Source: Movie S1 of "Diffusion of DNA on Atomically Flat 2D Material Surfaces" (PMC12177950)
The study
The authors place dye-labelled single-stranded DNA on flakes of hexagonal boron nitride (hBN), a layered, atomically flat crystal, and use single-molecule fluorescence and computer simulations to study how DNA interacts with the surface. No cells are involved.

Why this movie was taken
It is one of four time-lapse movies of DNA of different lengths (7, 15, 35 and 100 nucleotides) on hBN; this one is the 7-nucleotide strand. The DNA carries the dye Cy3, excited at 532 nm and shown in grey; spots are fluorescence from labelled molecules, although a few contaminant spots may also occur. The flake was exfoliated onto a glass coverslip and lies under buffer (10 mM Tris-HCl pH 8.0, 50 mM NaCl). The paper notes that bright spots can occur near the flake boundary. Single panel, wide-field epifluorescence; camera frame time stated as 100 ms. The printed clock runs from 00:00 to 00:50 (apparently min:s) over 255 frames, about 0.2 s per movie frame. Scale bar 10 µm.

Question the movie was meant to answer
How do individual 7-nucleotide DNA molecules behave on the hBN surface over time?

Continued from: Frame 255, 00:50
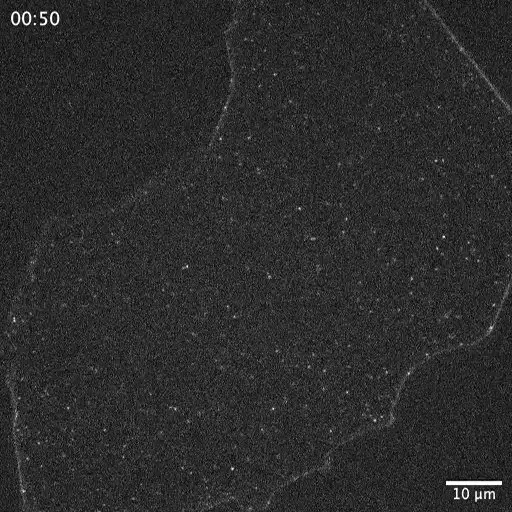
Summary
Seven-nucleotide DNA probably lies on hBN with its bases flat and stacked, held to the surface yet able to slide; in simulations strands diffuse very fast on hBN despite strong adhesion (PMC6787186). From 00:00 to 00:50 labelled strands are confined to the flake, about a hundred times denser there than on the glass. Most move in small steps: from frame to frame, 0.2 s apart, about seven in ten spots have a spot within 0.7 µm, against about two in ten by chance. Linked together, the steps give paths lasting seconds, within patches a few micrometres wide. Spot number changes little, so arrivals or recoveries roughly balance losses.

A minority stays put. One lower mid-flake site fills near 5 s and is lit almost to the end. A lower-right corner point switches on at 24.4 s and off in one step after 28.2 s; another molecule, caught near 34 s, is displaced at 40 s and absent from 41 s. Some places are shared by several strands, including a central-right diagonal occupied throughout and busier from about 14 to 22 s, and a narrow patch near the right side from 38 s.

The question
Individual 7-nucleotide molecules mainly diffuse along the surface, with pauses, and do not simply land and leave. Mean squared displacement of the mobile spots rises nearly in proportion to time, giving about 0.1 µm²/s, probably an underestimate because only steps up to about 1 µm were linked. About six in ten mobile spots belong to paths of 2 s or longer, against one in a hundred when frames are shuffled. About a third of the longer paths barely move, so trapping is common. The slow spread fits fast sliding interrupted by traps: exfoliated hBN carries about 4 × 10^10 defects per cm², which can bind DNA temporarily (PMC13195644), far too closely spaced to resolve here. In the companion movie of the 35-nucleotide strand the same measure is about a third as large, so the shorter strand moves faster. In a free-Cy3 companion movie the dye is a moving blur with almost no compact spots, so the spots here are unlikely to be loose dye. How each path ends (desorption, long slide, blinking or bleaching) remains open.

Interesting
1. Strands stay within separate patches and lines, leaving empty crystal between them. Step edges, wrinkles or dense defects may confine them. Confident that the patches exist and hold several strands, unsure of the cause. Overlaying summed localisations on atomic force microscopy of the same flake would test it.

2. The upper-right site is lit for most of the movie but falls near background for most of 25 to 31 s and again for about 2 s from 44 s, returning to the same place. It could be a reloading trap, a blinking contaminant or an emitting hBN defect. Imaging the bare flake first, then DNA with a second dye colour, would separate these.

3. Occupancy is steady for 50 s here, while in the 35-nucleotide movie spot number falls by about a quarter. Short strands may be resupplied faster from solution, or imaging conditions may differ. Low confidence. Washing out free DNA, varying laser power and bleaching a patch would distinguish these.

